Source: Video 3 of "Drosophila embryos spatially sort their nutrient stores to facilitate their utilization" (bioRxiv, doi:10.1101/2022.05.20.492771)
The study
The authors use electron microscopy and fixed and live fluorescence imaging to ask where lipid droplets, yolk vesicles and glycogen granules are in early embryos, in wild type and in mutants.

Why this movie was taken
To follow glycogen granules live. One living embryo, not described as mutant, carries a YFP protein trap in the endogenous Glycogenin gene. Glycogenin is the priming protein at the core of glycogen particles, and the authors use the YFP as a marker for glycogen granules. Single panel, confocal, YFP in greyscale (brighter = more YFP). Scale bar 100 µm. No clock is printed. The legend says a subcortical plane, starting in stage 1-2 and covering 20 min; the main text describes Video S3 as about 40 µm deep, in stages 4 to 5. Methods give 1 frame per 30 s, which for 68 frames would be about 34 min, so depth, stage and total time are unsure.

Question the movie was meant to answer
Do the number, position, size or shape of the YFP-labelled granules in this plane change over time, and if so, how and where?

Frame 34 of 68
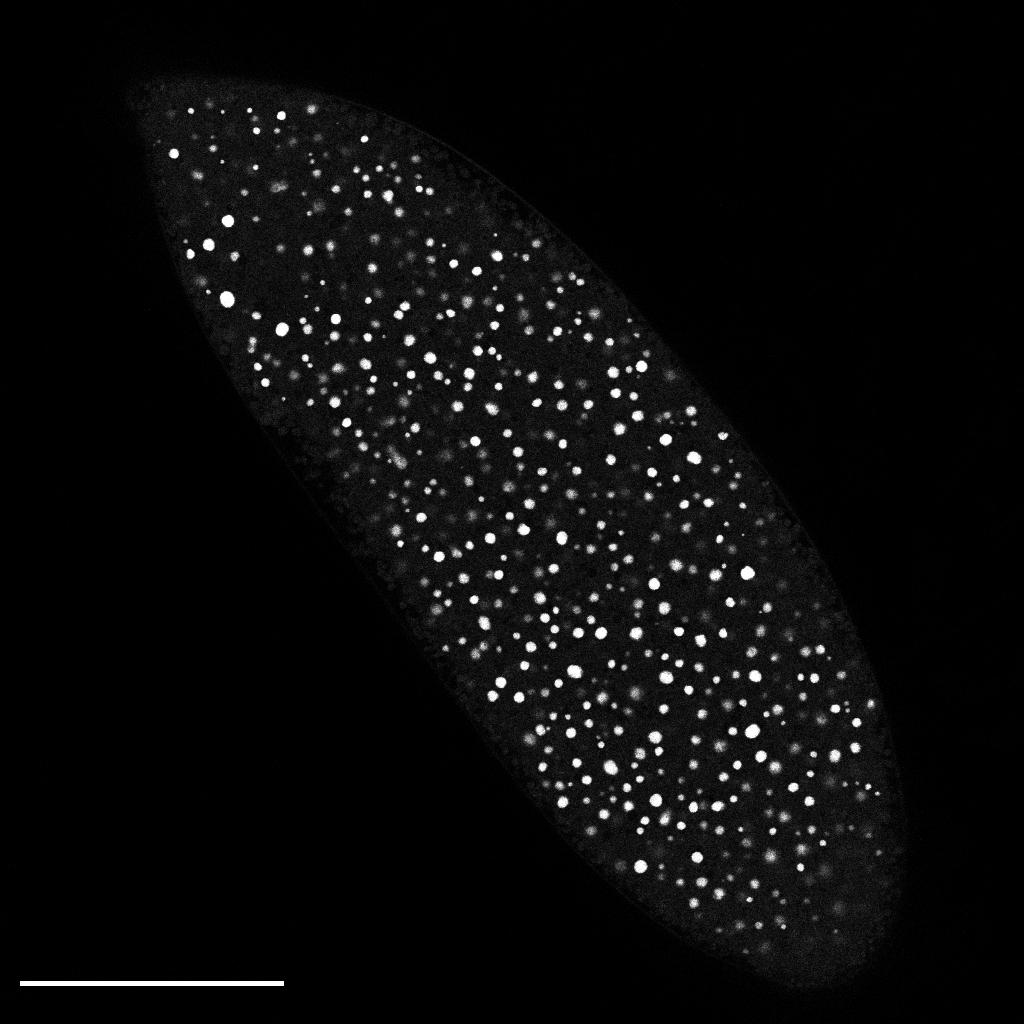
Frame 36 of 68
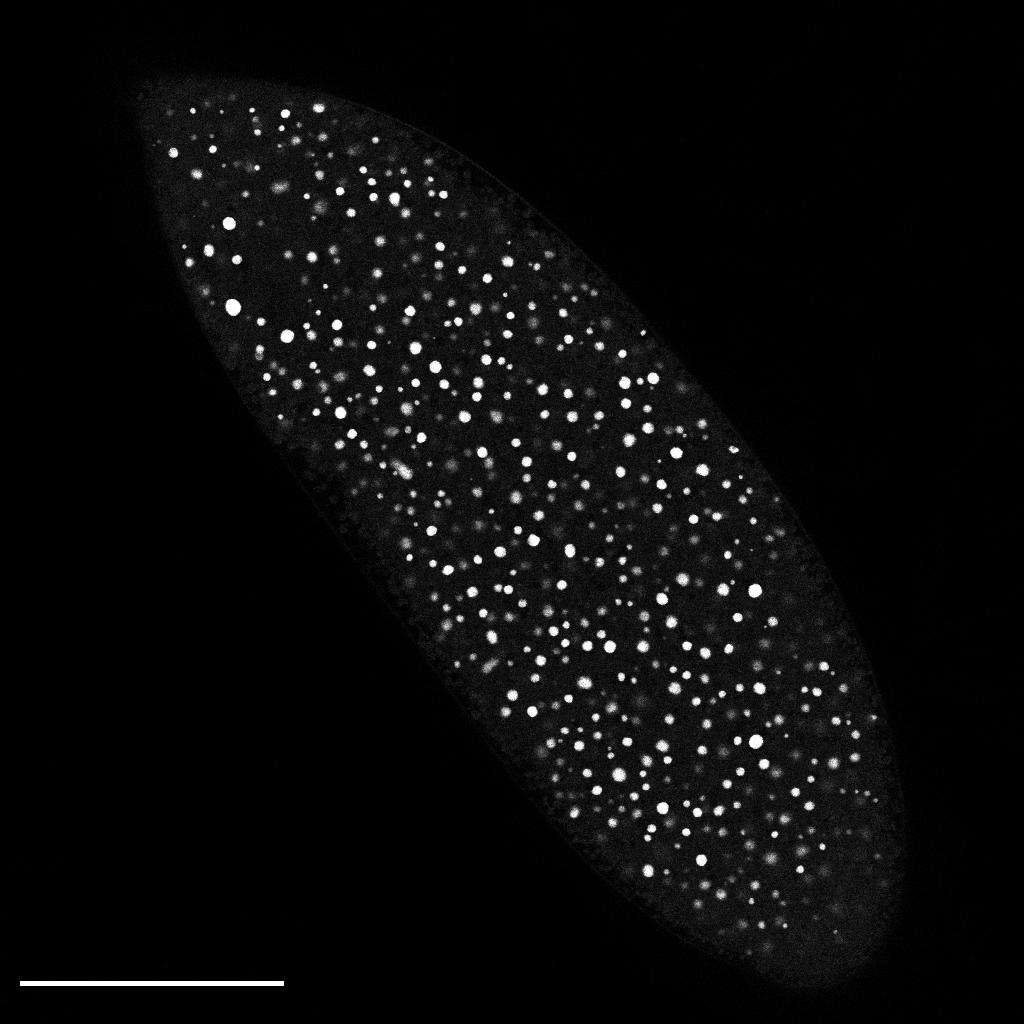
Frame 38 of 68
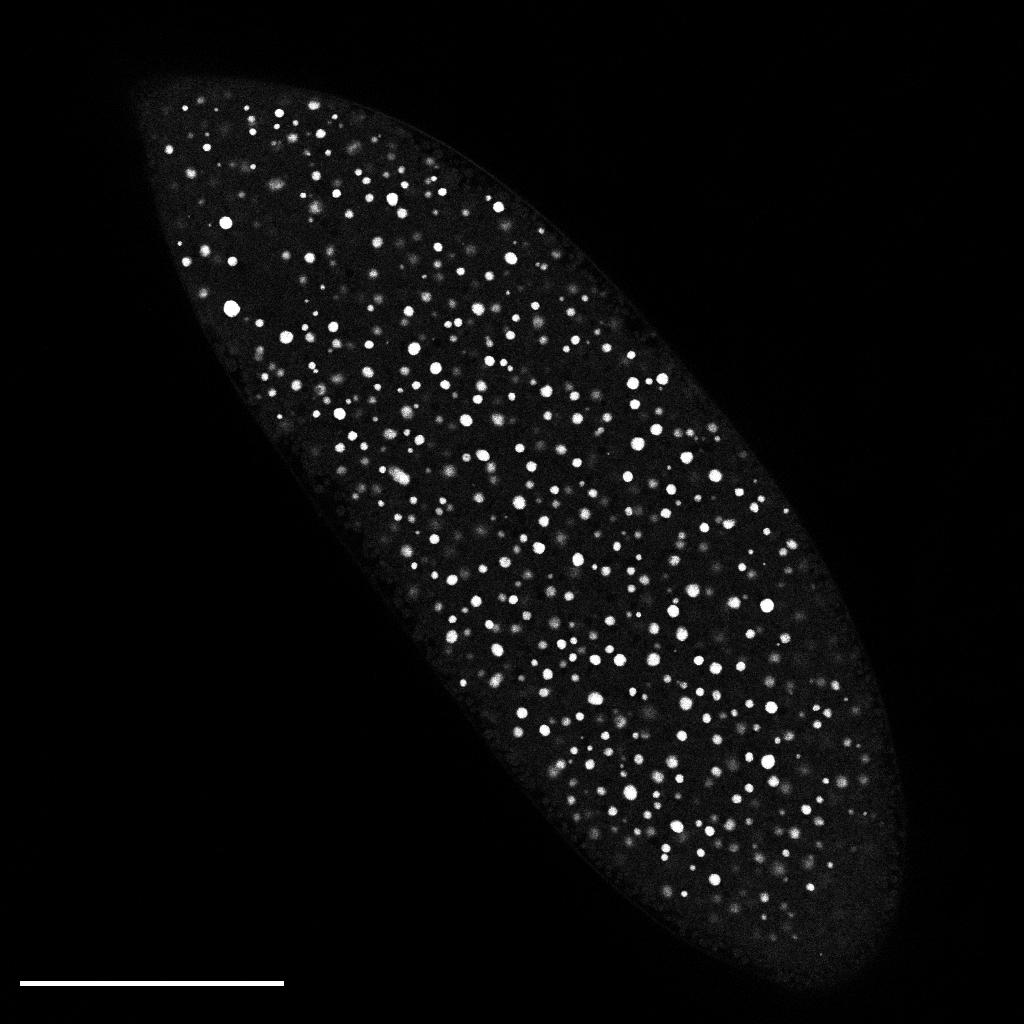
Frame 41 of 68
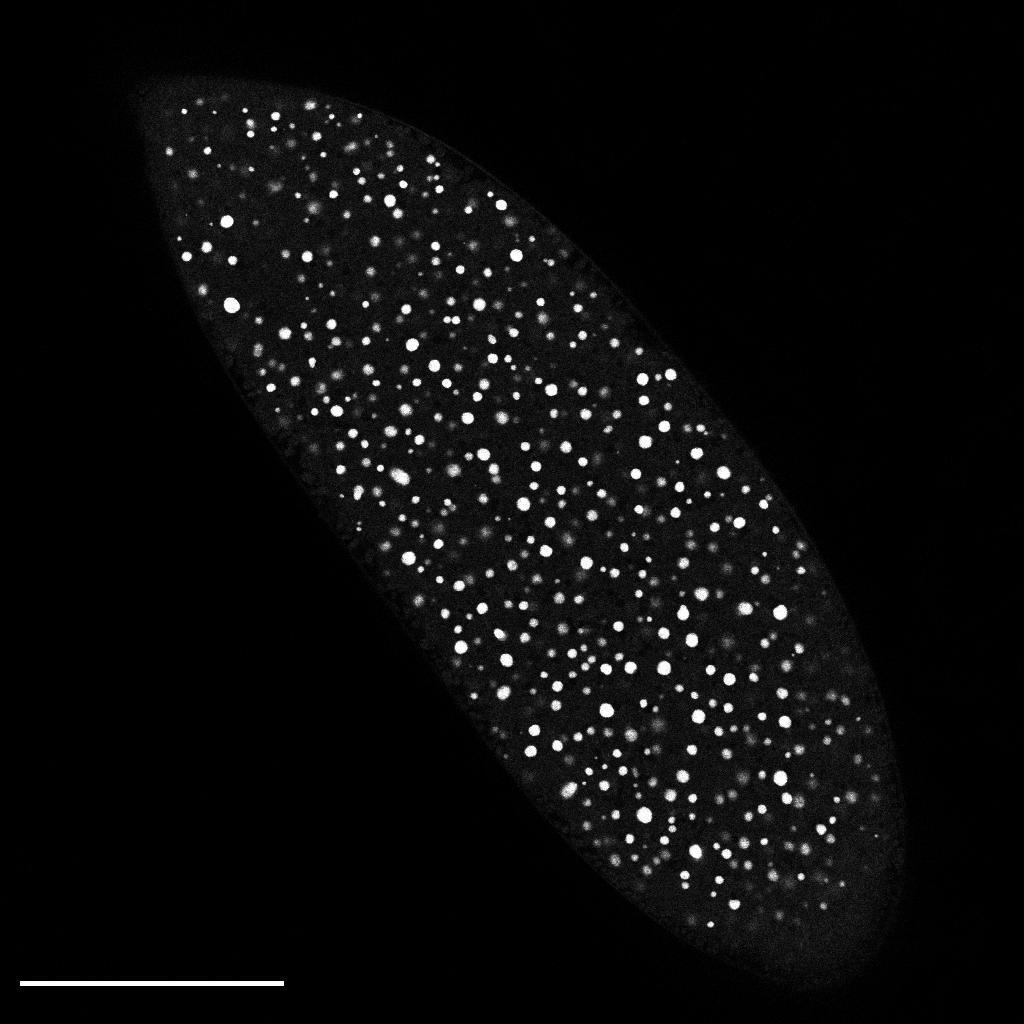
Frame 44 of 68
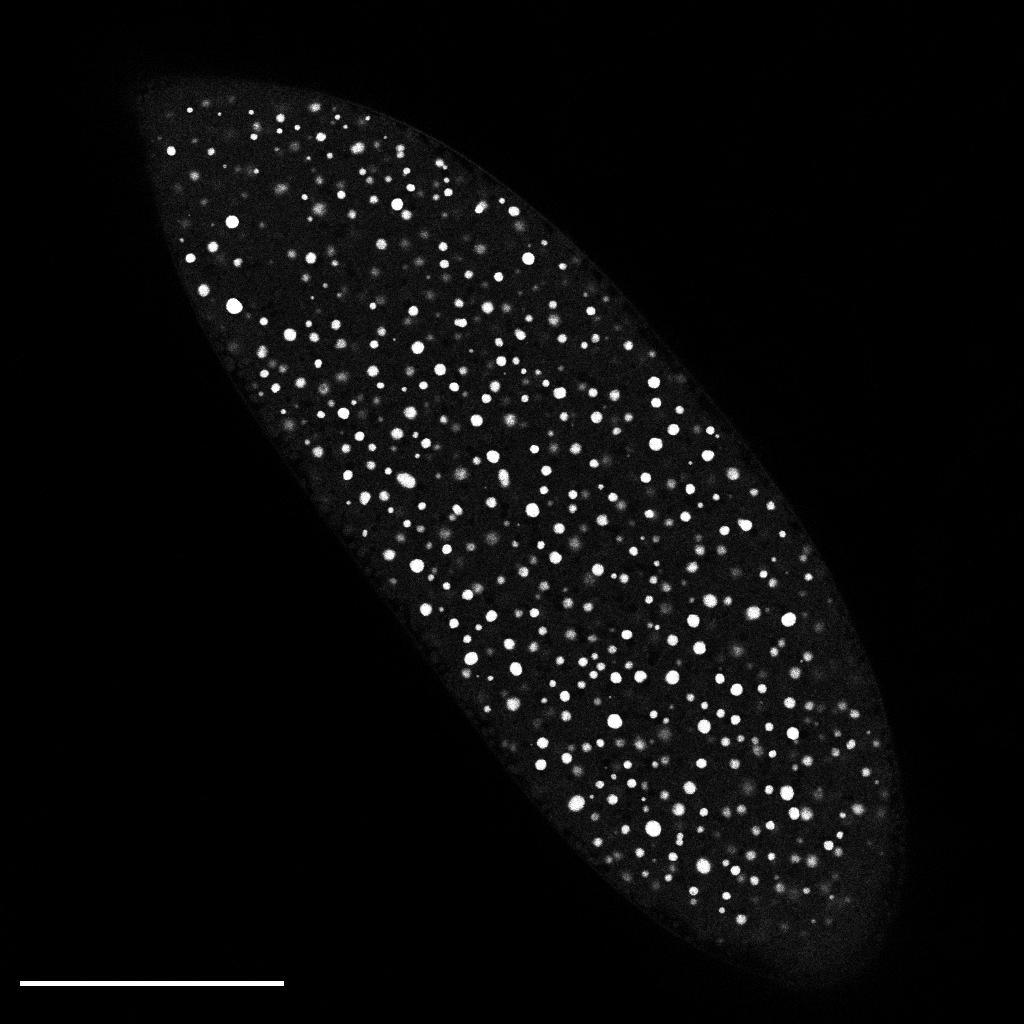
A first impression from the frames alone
A large two-part glycogen body rounds up slowly while keeping its area. Seen: a strongly elongated doublet is faint at frames 34-36, sharp and oval by 40-42, then shortens steadily to nearly round by about 48-53, with its projected area roughly constant from 38 onward. Inference: rotation toward the viewer would shrink the area, so surface-tension-like relaxation is more likely. Rounding takes several minutes for a body a few micrometres across, versus a few frames for the smaller pair, which would give a capillary velocity and hence a viscosity-to-tension ratio for a glycogen granule in vivo. Early frames are affected by defocus, so the true starting shape is uncertain.

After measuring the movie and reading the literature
Glycogen granules merge and round up like droplets
In one very young fly embryo, a large two-part glycogen granule rounds up over several minutes, and about half of all the elongated granules that could be followed did the same, as fluid drops do after merging.

Glycogen in the fly egg is packed in granules several micrometres across, with no membrane. Does one large two-part granule in Video 3 truly round up, and what does that say about the material?

It does. Two granules drift together over frames 20-30, with a blurred third nearby, touch as they dim out of focus, and return as one elongated body by frames 36-39. Between frames 39 and 52 its aspect ratio falls from 1.91 to 1.22 at nearly constant area, while neighbours stay near 1.1. The time constant is 6.2 frames, about 3 min at the stated 30 s per frame. It then leaves the plane, so a final sphere is not shown.

The reader's argument needs a correction. A constant volume becoming rounder should lose some area, so constant area is no proof. The short axis is better: over frames 41-52, with steady brightness, it grew 12%, where rotation predicts none and constant-volume rounding predicts 9.5%. Volume itself cannot be measured in one plane.

The behaviour is not peculiar to this body. Among bright elongated bodies that could be followed, 36 of 76 became round within 5-9 frames with their area kept; run backwards, only 5 of 67 did. Rotation and focus drift have no such direction in time. Twelve of the 76 stayed elongated and 28 were intermediate or lost area, so rounding is common, not universal. In 8 of 9 measurable mergers the product exceeded its parent beyond the range of ordinary granules, though some parents were dim. The clearest goes from peanut to near-disc in six frames.

The proposed contrast of slow large and fast small bodies came out against: over 15 bodies, size explains little (rho 0.47, p=0.08), and two of about 6 µm round twice as fast as the target. Feeding by the third granule may explain its slowness; this is inference. No viscosity-to-tension value should be quoted. Surface tension as the driver is also inferred.

The paper reports fusion but describes its products as larger and less spherical, at stages 4-5 (Fig. 2). Figs 1-3 and Supplementary Figs 1-4 show stills, none with shape against time. Rounding at this earlier stage is what remains new.

A lead only: in one Jabba mutant embryo, one chain of lipid-coated bodies stays in contact for about 20 frames without merging. Glycogen-labelled z-stacks in both genotypes would test whether the shell blocks merging.

I found no paper reporting live rounding of fused glycogen granules, but the search was limited, and droplet-like fusion is common among condensates.

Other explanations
Rotation or tilt of a rigid doublet. For: one plane only. Against: the minor axis grows; over frames 41-47 area fell about 4% where rotation would require about 21%; 36/76 forward against 5/67 backward. About 7% for the target.

Change in focus of a fixed shape. For: brightness climbs up to frame 41 and falls after 52; it adds to the early thickening. Against: brightness steady at frames 41-52 while AR falls from 1.6 to 1.2. About 10% as sole cause; likely a contributor.

Feeding by a third granule. For: a blurred third partner is seen; the two in-focus parents (areas about 120 and 105 px) account for only about two thirds of the volume implied by 240 px (my arithmetic, spheres assumed). Could explain the long tau. About 35% as a contributor; still coalescence.

Squeezing by cytoplasmic flow. For: global motion pulses. Against: rounding continues in frames 44-46, when motion is low. My earlier impression that events cluster at pulses was not tested; start frames are spread from 1 to 49. About 5%.

Scan or motion distortion. Neighbours stay round in the same frames. Under 2%.

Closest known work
Nearest opened: the source preprint, 10.1101/2022.05.20.492771. Same strain and same claim that granules fuse. New here: live rounding after fusion at the early stage, its time constant, its time asymmetry, and weak dependence on size.
PMC10449164 (opened, passages): same group, Jabba lipid droplets adhere to glycogen granules; my term search found nothing there on granule coalescence.
PMC13403541 (opened, searched 'glycogen', no match): liver liquid-crystal droplets; other material.
PMC9042795 (abstract only): oskar granules as solid-like condensates in fly oocytes; same type of question, other body, opposite state.
PMC11290452, PMC11546884 (abstracts only): yeast glycogen granules in autophagy; no coalescence in the abstract.
PMC8613291 (abstract only): nucleolar coalescence; known kind of physics.
From memory only, not found by search: a 2021 report of glycogen phase separation in liver tumours. The journal version of this preprint was not found either, so it may say more.

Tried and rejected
Size scaling of relaxation time: not significant. Volume conservation from both parents: matcher picked unrelated neighbours, ratios 0.33-3.2, discarded, so untested. First fit of k950 began before contact (tau 14±9.5); refitted from contact 5.2±0.7. Constant area as the signature of relaxation: rejected, since two equal spheres becoming one lose about 21% of projected area. Minor-axis growth in the 36 rounded tracks (all 36 up) is not independent evidence, because falling AR at kept area forces it. Pass-bys such as k567 (two discs that separate in focus) were excluded by eye from the 14 fitted events. Link between event starts and cytoplasmic pulses: not tested, withdrawn. A check failed on a syntax error.

